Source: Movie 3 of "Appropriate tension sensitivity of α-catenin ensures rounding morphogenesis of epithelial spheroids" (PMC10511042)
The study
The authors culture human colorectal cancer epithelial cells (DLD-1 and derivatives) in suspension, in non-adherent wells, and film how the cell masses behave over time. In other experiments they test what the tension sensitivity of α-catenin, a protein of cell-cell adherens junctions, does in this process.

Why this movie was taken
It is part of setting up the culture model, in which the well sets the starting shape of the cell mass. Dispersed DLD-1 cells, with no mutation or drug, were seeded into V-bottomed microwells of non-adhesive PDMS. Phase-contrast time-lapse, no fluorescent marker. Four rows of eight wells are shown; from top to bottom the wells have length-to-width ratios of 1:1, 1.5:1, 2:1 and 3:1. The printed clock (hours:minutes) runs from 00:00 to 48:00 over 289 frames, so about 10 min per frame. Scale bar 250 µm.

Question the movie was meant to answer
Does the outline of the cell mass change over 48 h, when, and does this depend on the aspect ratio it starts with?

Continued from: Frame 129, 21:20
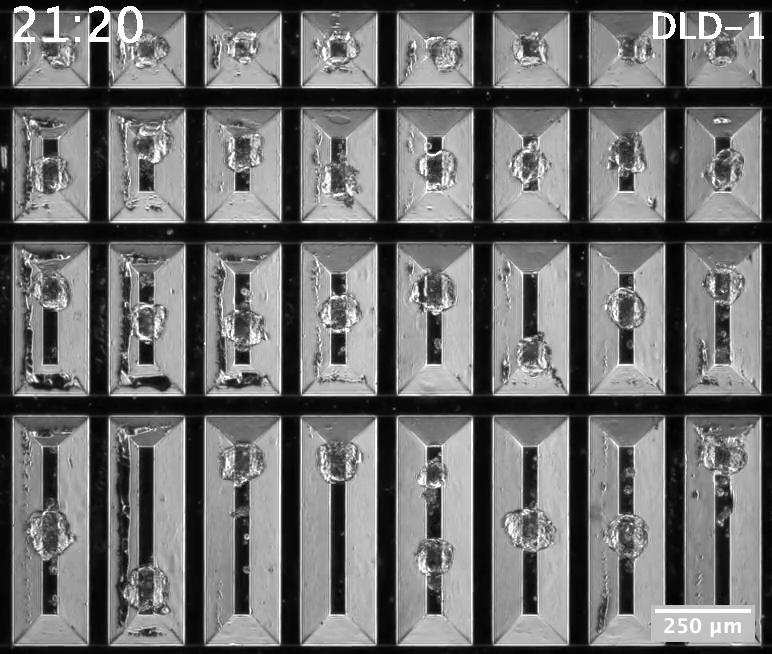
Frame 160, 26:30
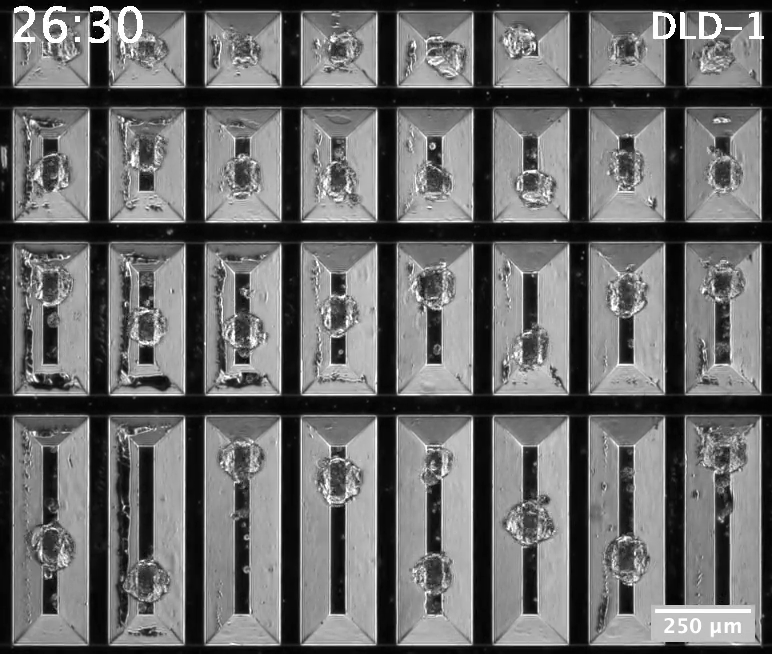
The DLD-1 masses have reached a near-plateau: cell-cell tension now mostly maintains compact bodies rather than shortening them. Their shapes are alike but their sizes are graded, from about 90 µm across in the 1:1 wells to about 120-125 µm in the 3:1 wells. A few finish tidying, such as a 2:1 mass that draws in its side projections and a 3:1 mass whose ragged outline becomes rounder. The 1.5:1 mass that had turned ragged also regains a compact outline, although loose cells still cling to its side.

Many masses slide and probably roll as cohesive units. Two 1:1 masses leave their small floor and come to rest up the slopes, one by about 23:10 and the other by 25:50. Settling under gravity cannot explain this, so residual grip on the wall or the cells' own traction is likely. On one 3:1 mass, a small dark knob shifts from one side to the other while the outline turns lemon-shaped, so a change in view could explain this better than new contraction. In the two-lobed well, the bead moves around the upper lobe and travels with it, showing that they have adhered, a firmer join than I allowed at 21:20. They have not merged into one smooth body, and the lower lobe remains separate.

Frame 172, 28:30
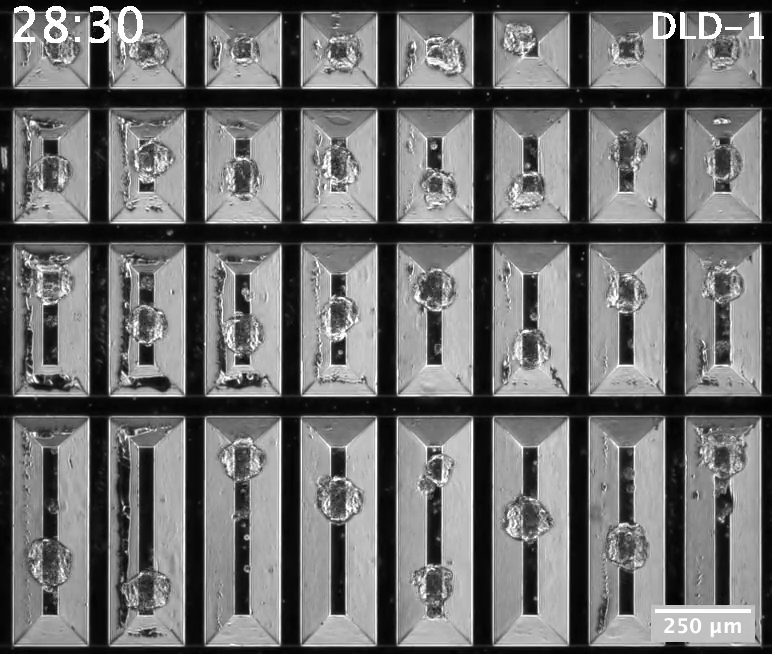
The DLD-1 masses remain at their compact plateau, now turning and sliding as cohesive bodies with little further shortening. In the two-lobed 3:1 well, the bead starts below the upper lobe, is lost from view by 27:10, reappears above it at 27:30, disappears again and returns below by 28:10. This to-and-fro fits an attached pair tumbling as a unit, so they hold together at least loosely, yet 2 hours brings no merging. The lower lobe stays separate.

The lemon-shaped 3:1 mass looks round by 26:50 and pointed again at 28:30, supporting my earlier reading that rolling changes its outline. The same caution applies to a 2:1 mass that goes from tapered to nearly round between 27:10 and 28:10, and to a ragged 1.5:1 mass that looks more compact: continued tension-driven rounding is possible, but reorientation would look similar. The two 1:1 masses on the slopes do not slide back to the floor, so their hold on the wall outlasts a brief nudge.

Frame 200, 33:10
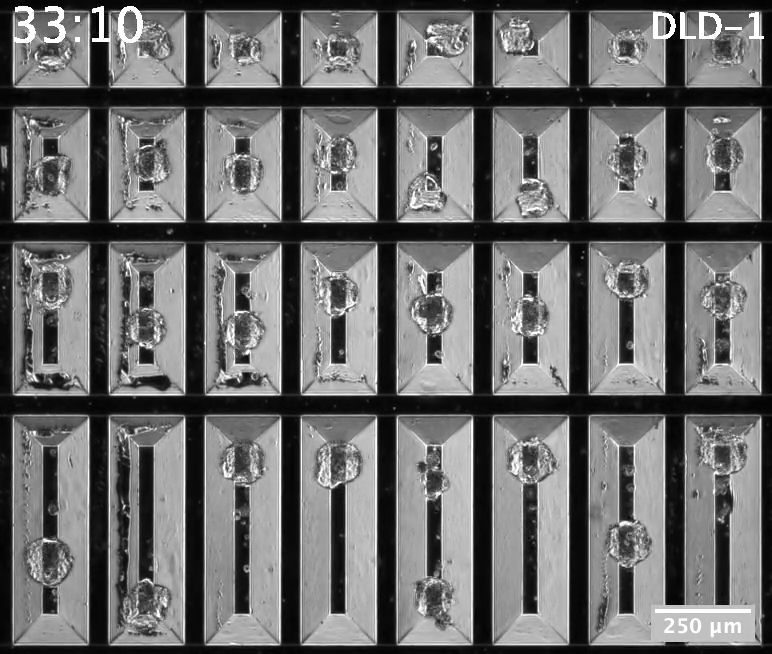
The DLD-1 masses hold their compact plateau: adhesion and cortical tension keep each row near its own size, from about 95 µm across in the 1:1 wells to 125 µm in the 3:1 wells, while the bodies continue to slide and turn. The sixth 3:1 mass travels about 145 µm toward its end wall, mostly after 30:50, and changes between pointed and rounder outlines as it goes. One 2:1 mass moves the opposite way to its neighbours, and movements in different wells show no common direction, so a plate tilt or shared flow is unlikely; local flow could drive this, or perhaps the cells' own traction or collective rotation.

In the two-lobed 3:1 well, the bead swings from below the upper lobe to above it yet stays attached without merging, now nearly five hours after 28:30. The separate lower lobe slides onto the small clump lying at its end of the floor by about 29:30 and then carries it as a dark, ragged cluster. The cluster was thus picked up rather than squeezed out of the lobe, and may consist of poorly adhesive or dying cells.

Some 2:1 outlines become more even, but masses resting against end walls or slopes, including one 1:1 and one 1.5:1 mass, still look angular. Viewing angle probably contributes.

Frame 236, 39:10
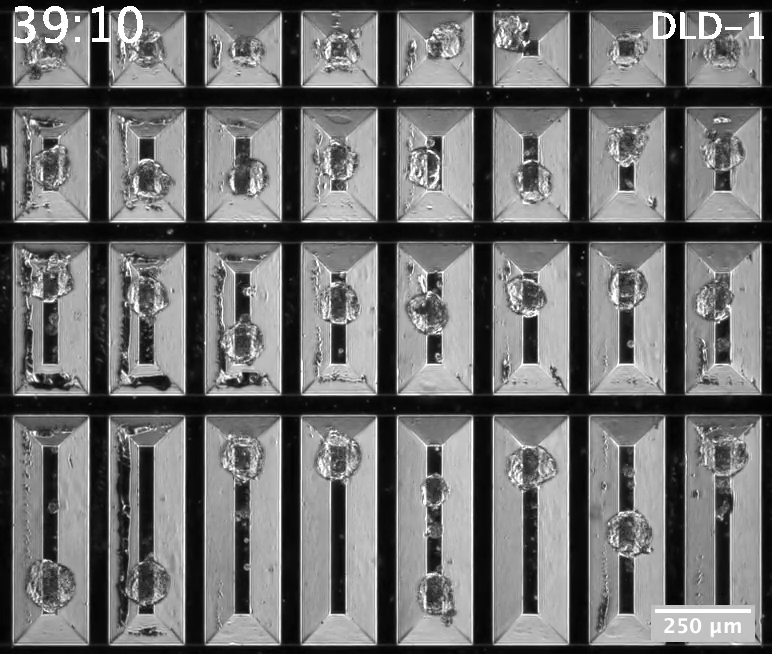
The DLD-1 masses remain at their compact plateau, with cell-cell tension holding their size while whole bodies keep sliding and turning. Starting ratio leaves no clear trace in roundness, but it does in size: masses from the 1:1, 1.5:1, 2:1 and 3:1 wells average about 97, 109, 113 and 124 µm across, probably because longer wells caught more cells.

Resting position accounts for much of the remaining angularity. The second 3:1 mass leaves its end wall and looks nearly round by 39:10, as does one 1.5:1 mass, while another 1.5:1 mass that reaches its end wall becomes wedge-shaped. Tilted viewing or soft tissue pressing on the slopes could explain this. Neighbours still move in different directions, and a 1:1 mass already on the slope edges farther toward the ridge; residual grip or traction might drive this.

In the two-lobed 3:1 well, the bead and a dark cluster swing below the upper lobe by about 37:10, and within 20-40 minutes the bead lies on the floor beyond a visible gap. The contact was therefore weak, or a thin thread remains. The upper lobe looks smoother after losing them, while the lower lobe still carries its own ragged cluster.

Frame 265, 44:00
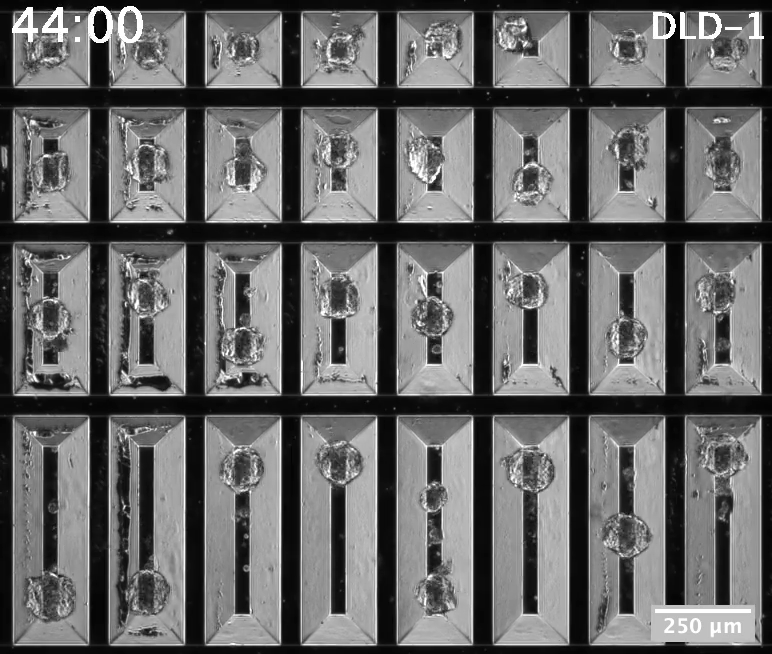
The DLD-1 masses stay at their compact plateau, with adhesion and cortical tension holding each near its earlier size, and some now turn visibly as whole bodies. The first 2:1 mass leaves its end wall, then a dark side knob swings from its flank to below it between 41:40 and 44:00, roughly a quarter turn. The knob is probably loosely attached or dying cells kept outside the compact tissue. The seventh 2:1 mass travels about 125 µm without breaking up, while a 1.5:1 mass moves the other way, so local flow or the cells' own traction remains possible.

In the two-lobed 3:1 well, the lower lobe's ragged cluster moves from its far side to its near side, so it is still attached and the lobe has probably turned. The bead remains apart from the upper lobe, with no sign of fusion.

The first 3:1 mass turns angular at its end wall, again linking outline to resting position. The fifth 1.5:1 mass, also angular, lies on the side slope with one edge along the floor, which fits the same link.

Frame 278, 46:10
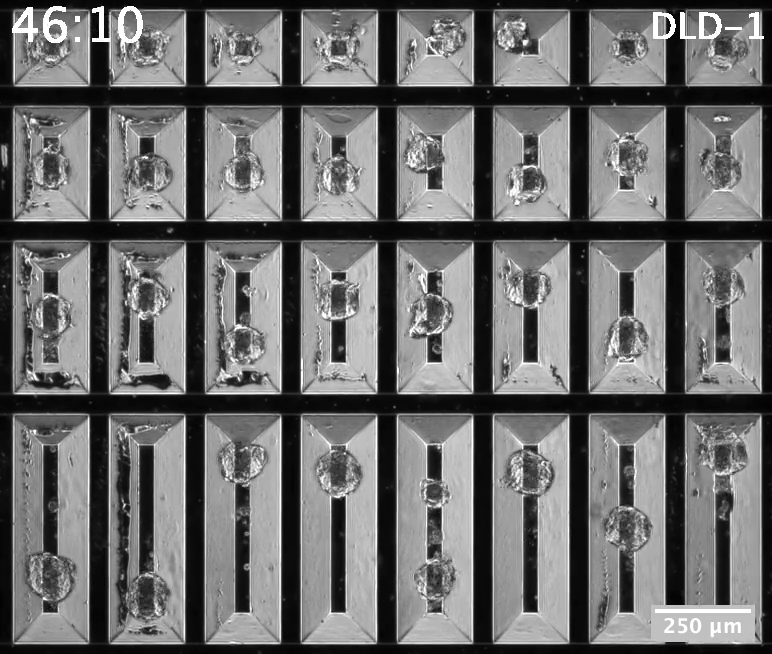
The DLD-1 masses remain at their compact plateau, with adhesion and cortical tension keeping each body together while it slides and turns. The first 3:1 mass moves about 50 µm off its end wall and changes from angular to nearly round. The third 3:1 and seventh 2:1 masses do the reverse, turning angular as they reach their end walls. This strengthens the link between outline and resting position: wall contact or tilted viewing probably alters the silhouette without loss of compaction.

The fifth 2:1 mass shows a side lobe, becomes a smooth oval, then shows the lobe again, fitting a rolling, unevenly shaped body better than repeated contraction. The fifth 1.5:1 mass changes from angular to compact mostly within 20 minutes while still lying on the slope, so a turn of the body probably contributes as well as where it rests.

In the two-lobed 3:1 well, the lower lobe looks rounder and its ragged cluster is less obvious, perhaps turned out of view. Upper lobe, bead and lower lobe remain unfused.

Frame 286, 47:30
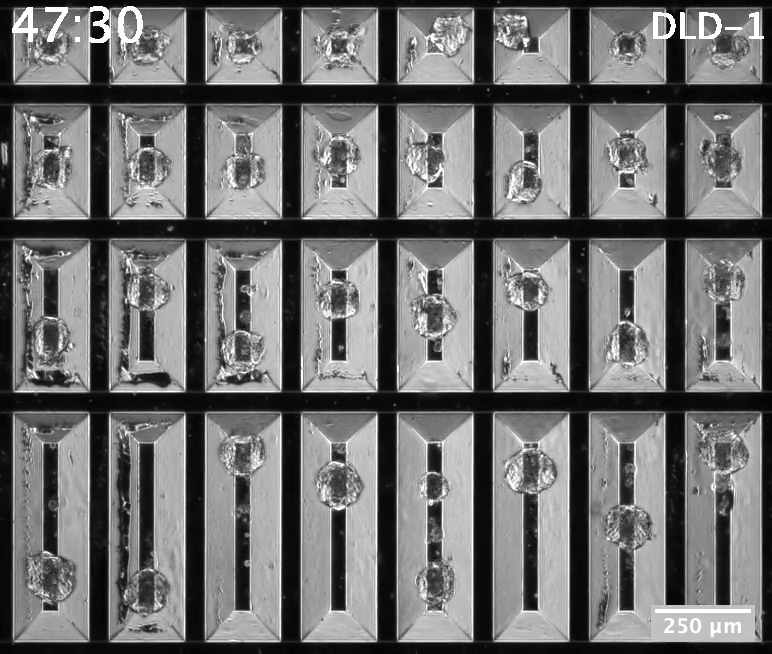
The DLD-1 masses stay at their compact plateau, with adhesion and cortical tension holding each together while it slides and turns. The fourth 1.5:1 mass moves about 45 µm, mostly between 46:20 and 46:40, while the first 2:1 mass travels about 50 µm the other way. Neither breaks up nor clearly changes size, again suggesting local flow or the cells' own traction acting on weakly anchored bodies.

At 46:10 I linked angular outlines too firmly to end-wall contact: the third 3:1 and seventh 2:1 masses become nearly round while lying closer to their end walls, whereas the first 3:1 mass turns angular with little net movement. Rolling of unevenly shaped bodies probably matters more, though modest surface remodelling is possible. The fifth 2:1 mass loses its side lobe again, mostly by 46:40, as rolling would predict.

In the two-lobed 3:1 well, the upper lobe looks rounder, but lobes and bead remain unfused. Adhesive, compacted tissue still needs lasting contact to merge.

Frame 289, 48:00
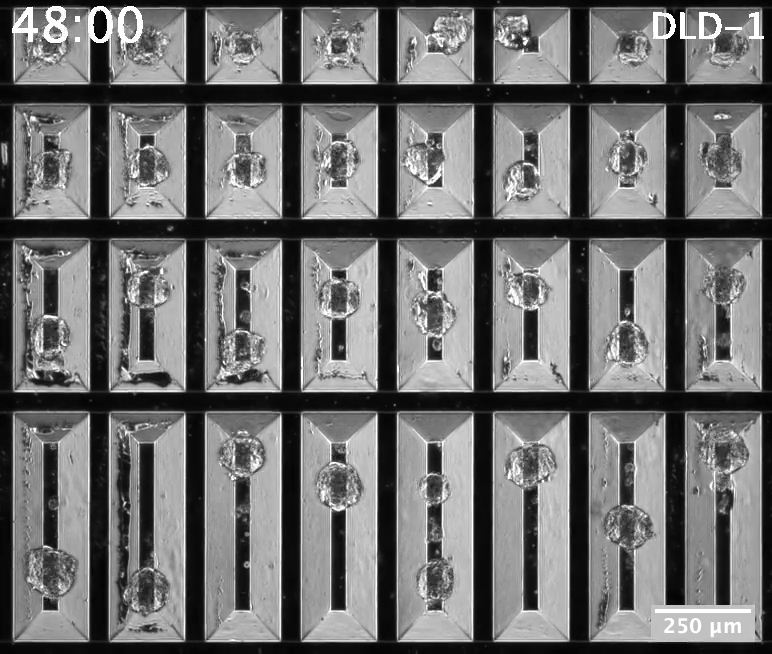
The DLD-1 masses end the movie at their compact plateau, held together by adhesion and cortical tension while they shift and turn. The sixth 3:1 mass slides about 15-20 µm toward its end wall without breaking up. The fifth 1.5:1 mass, half on the slope, looks wedge-shaped again, while the sixth goes from angular to rounder. Such quick, opposite changes fit rolling of uneven bodies better than renewed contraction or loosening. In the two-lobed 3:1 well, lobes and bead remain unfused.

Over 48 hours, outlines did change. Gathering was under way from about 02:30, all three elongated rows had lost half of their excess length by about 03:20-04:00, projected area stopped falling by about 07:30, and rounding was mostly complete between about 11 and 15 hours. Timing was similar whatever the starting ratio. All four ratios converge in shape, at a length-to-width ratio of about 1.1-1.3, but not in size: about 97, 112, 119 and 127 µm across from 1:1 to 3:1. The split 3:1 mass shows that convergence into one body requires continuity. Actomyosin tension carried through cadherin-catenin junctions is the probable driver, but without a perturbation this movie cannot test α-catenin's role.

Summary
DLD-1 cells with little foothold on PDMS adhere mainly to one another. Cadherin-catenin junctions probably transmit actomyosin tension between them, so the mass behaves as if it had a surface tension. At 00:00 gravity and the wells set the shape: loose, grainy piles, about 500 µm long and nearly seven times longer than wide in the 3:1 wells. From about 02:30 the cells moved as cohesive clumps and strips withdrew from parts of their floor. Some steps were too fast for cell rearrangement, but wells did not move in step, so local disturbance is likelier than shaking of the plate. By 07:10 the 3:1 masses were about 150-165 µm long and every row covered only about 40% of its starting area. Slower rounding followed, mostly complete by 11-15 hours. Afterwards the masses kept their compact form to 48:00 while sliding and probably rolling as units. The main exception was a 3:1 mass that split into separate bodies.

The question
The outline clearly changes, and its timing depends little on starting ratio. The three elongated rows lose half their excess length by about 03:20-04:00 and most masses first fall below a length-to-width ratio of 1.3 at about 11-13 hours, slightly later in the 3:1 wells. The 1:1 masses shrink in area over the same hours, so compaction does not need an elongated start. Median ratios of about 1.1, 2.2, 3.5 and 6.7 converge to about 1.1-1.3 (compare 00:00, 03:40, 09:20 and 15:20). Size does keep a trace: about 97, 112, 119 and 127 µm across at the end. Limits: ratio is confounded with cell number, there are at most eight wells per ratio, and outlines are projections altered by rolling. This movie does not test mechanism. In companion movies of the study, α-catenin-deficient R2/7 cells stay spread along the well at 48:00, and cytochalasin D or jasplakinolide leaves strips at full length, so α-catenin and actin turnover are probably needed. In other aggregates, losing α-catenin or inhibiting myosin II lowers tissue surface tension (PMC3563668).

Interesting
First, the split 3:1 mass made bodies that rounded separately and stayed unfused at 48:00. Small clumps touched the lobes for hours without merging; one broke away at about 37:30, and another was picked up from the floor at about 29:30. They may be dying or poorly adhesive cells: DLD-1 spheroids are known to leave out cells that have lost α-catenin (PMC5773514). I am confident of the separation, less so of the cause. Staining for α-catenin and death markers, and pushing lobes together, would test it.

Second, size follows cell supply. The 3:1 masses started with about 2.8 times the footprint of the 1:1 masses, predicting a 1.4-fold wider sphere at equal packing; the measured ratio is about 1.4 at 15:20 and 1.3 at 48:00, as the 1:1 masses widen slightly. Growth or a changed resting position could explain that; cell counts and volumes would tell.

Third, compact masses move independently of their neighbours, one 2:1 mass turned about a quarter turn around 41:40-44:00, and two 1:1 masses rested on the slopes from about 23:10-25:50 to the end. A shared flow or tilt is unlikely; local flow, residual grip, or traction and collective rotation remain. Tracking nuclei beside passive beads, with and without inhibitors of myosin II or Arp2/3, could separate these.

